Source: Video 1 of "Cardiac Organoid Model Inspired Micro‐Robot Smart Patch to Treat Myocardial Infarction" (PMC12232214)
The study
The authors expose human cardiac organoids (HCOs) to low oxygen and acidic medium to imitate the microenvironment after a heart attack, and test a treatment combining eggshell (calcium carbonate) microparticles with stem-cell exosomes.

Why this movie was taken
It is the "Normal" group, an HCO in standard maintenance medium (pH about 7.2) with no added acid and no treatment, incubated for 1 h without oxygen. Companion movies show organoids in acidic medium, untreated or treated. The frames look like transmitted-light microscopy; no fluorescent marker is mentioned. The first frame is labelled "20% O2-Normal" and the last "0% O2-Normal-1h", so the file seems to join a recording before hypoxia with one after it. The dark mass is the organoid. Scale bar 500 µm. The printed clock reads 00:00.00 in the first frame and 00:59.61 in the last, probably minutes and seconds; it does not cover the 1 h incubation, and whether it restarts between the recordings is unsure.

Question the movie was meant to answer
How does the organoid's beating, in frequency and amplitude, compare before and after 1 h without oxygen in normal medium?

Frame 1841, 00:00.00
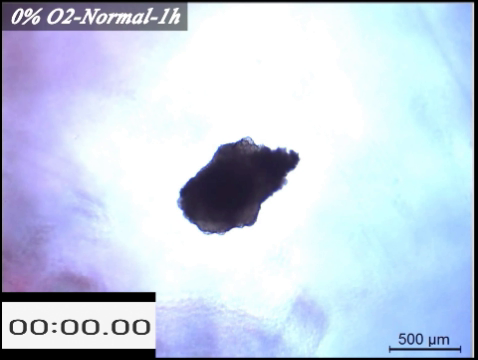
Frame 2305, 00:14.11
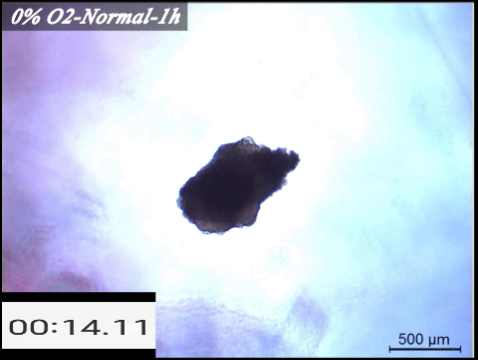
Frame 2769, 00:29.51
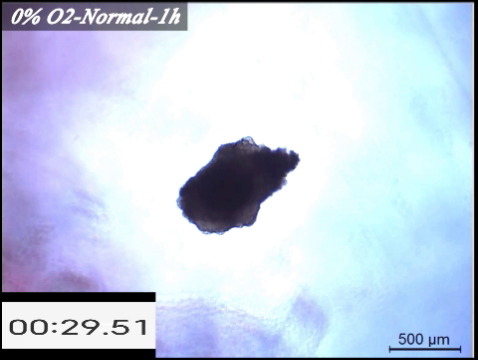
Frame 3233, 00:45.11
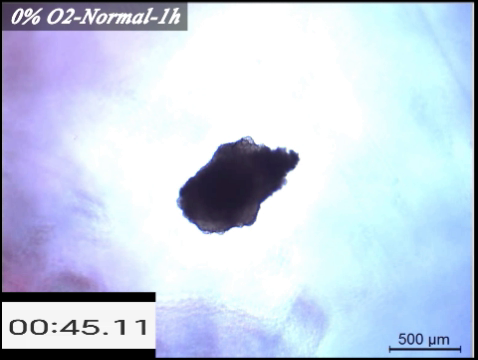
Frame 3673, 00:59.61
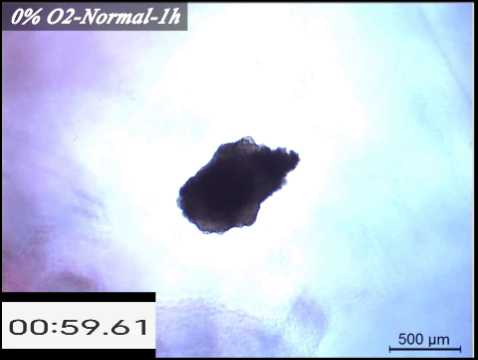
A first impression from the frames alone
Regular single beats give way to short groups separated by seconds of silence. Under oxygen the notes count about 46 beats, mostly single and 1.15–1.5 s apart. After hypoxia they count about 17 beats in eight groups, with about 5–7.5 s of stillness between groups. Simple slowing would lengthen every interval. Here the beats inside a group are at least as close as at baseline, so a slow on/off gate seems to have been added to a pacemaker that still works. Candidates are ATP-sensitive potassium current, sodium-pump hyperpolarisation after a run, oscillating glycolysis or membrane potential, or intermittent exit block. The background expects a change in frequency and amplitude, but mean beats per minute would hide this change of pattern. A single organoid without a time-matched oxygen control can't show that hypoxia is the cause.

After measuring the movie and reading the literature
Heart organoid beats in pairs after oxygen loss
After an hour labelled as oxygen-free, one lab-grown human heart organoid no longer beat about every 1.1–1.4 seconds but mostly in quick pairs separated by about 5–7 seconds of stillness; the cause is untested.

What cannot be tested comes first: there is one organoid in this condition, no time-matched oxygen control and no voltage or calcium signal. Cause and mechanism are therefore inference.

The change of rhythm itself is real. In oxygen the organoid makes 45–47 contractions in about a minute, 0.9–2.3 s apart, median 1.1–1.4 s, with uneven height. After the hour labelled 0% O2 it makes 18–19, in nine groups: eight pairs, the first inferred partly from a beat under way at the start, and one triplet. Beats within a group are about 0.7 s apart; silences last 4.6–7.3 s. Each pair is two complete contraction cycles. Background, threshold and sampling checks argue against an artefact. A beat at one-fifth strength would have been seen in the silences; none was. Timing is good only to about a quarter of a second.

The first reader's count and gaps were close. The inference needs narrowing. Closely spaced beats were taken to mean an unchanged pacemaker behind a slow gate. But the median within-group interval is about half the baseline median (7 of 10 shorter than every baseline interval, 3 of 10 not), and eight of nine groups stop at two, more strictly than shuffled intervals (p=0.00015, a post-hoc test). A slow rhythm of about nine per minute, each beat followed by one coupled early beat, explains this at least as well. On that reading simple slowing did happen, with an extra beat added. A gate and exit block remain open.

Evidence against hypoxia as the requirement: a companion organoid (S2) shows apparent pairs while still in oxygen, at coarse sampling, although another (S3) is regular. Neither of two acid movies shows clear paired groups at 1 h. Position and lighting also changed between the two sections here.

The paper reports slower, weaker beating and plots only beats per minute. The movie's fall of about 60% matches none of three plotted Normal organoids (at most about 28%) and resembles one of three acid organoids (about 44→18). A counting rule, an unplotted organoid or a label slip could explain this.

Group beating is old: Luciani's frog heart, and bursts with pauses in rat heart-cell sheets without hypoxia. Human stem-cell heart cells slow in hypoxia. What is left is strict pairing in one human organoid, a new instance of a known kind, useful as a warning that mean rate hides rhythm.

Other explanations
1. Slow on/off gate on an otherwise working pacemaker (first reader: KATP current, sodium pump, metabolic oscillation): about 30%. For: seconds-long silences with fast beats inside; short fixed runs are possible for a gate. Against: 8 of 9 groups stop at two, and the median within-group interval is about half the baseline median, so the pacemaker inside is not simply unchanged. No ionic candidate is tested.
2. Exit or conduction block (Luciani/Wenckebach-type or sinoatrial), excitation continuing in a small region: about 15%. For: classical group beating. Against: no motion above about 20% of a beat in the silences; sampling is too coarse to test for integer multiples.
3. On cause, overlapping the above: irregular spontaneous beating, cooling, handling, medium or reoxygenation rather than hypoxia; about 40% that a handled oxygen control would show it too. For: possible pairs in S2's oxygen baseline. Against: S1's and S3's baselines are fairly regular.
4. Artefact (sampling alias, keyframes, drift, contraction-relaxation counted twice): under 5%. Against: background control, a simulated regular 3.3 s rhythm stays unpaired, two-cycle PCA.
5. Mislabelled clip or a different organoid before and after: about 15%, overlapping. For: counts match no plotted Normal organoid. Against: similar elongated shape with one tip and no 0h section, as expected of Normal.

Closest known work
Nearest: PMC4452796 (opened at keywords): neonatal rat heart-cell monolayers show 'occasional pauses between bursts of faster beats', pauses over 3 s, without hypoxia. Same: bursts and pauses in cultured heart cells. Differs: rat, 2D, substrate effect, no strict pairs. It cites Bub et al. 1998, bursting calcium rotors (PMC21500, tried, not available). 
PMC11604727 (opened at keywords): Luciani showed group beating in isolated frog heart in 1873. Same: groups with pauses. Differs: frog, conduction-block setting. 
PMC9792238 and PMC7893031 (opened at keywords): human iPSC heart-cell sheets slow in hypoxia with conduction change. Same: human cells, low oxygen. Differs: 2D; no grouping in the passages read. PMC7893031's introduction cites an earlier report of arrhythmias in such models. 
PMC11313350 (opened at keywords): 16 h hypoxia lengthens the beat period. Rate only in the passages read. 
Left as new: strict pairs (8 of 9 groups) in one human cardiac organoid after a labelled 0% O2 hour at normal pH. Ten title/abstract searches of an open subset cannot establish absence elsewhere.

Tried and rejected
Single contraction with rebound: rejected by two same-sign PC1 peaks and two full PC2 cycles. 
Two regions contracting in turn: not supported; most blocks move at both beats, at this coarse resolution. 
Keyframe or drift origin: background steps are not phase-locked to the groups. 
Sampling alias: a simulated regular 3.3 s rhythm stays unpaired. 
Small events in the silences in frame differences coincide with background steps. 
First other-movie traces used badly placed crops and were replaced by a check. 
One script stopped on an error before its injection test; the test was rerun in a check. 
The main movie could not be reopened for finer sampling.

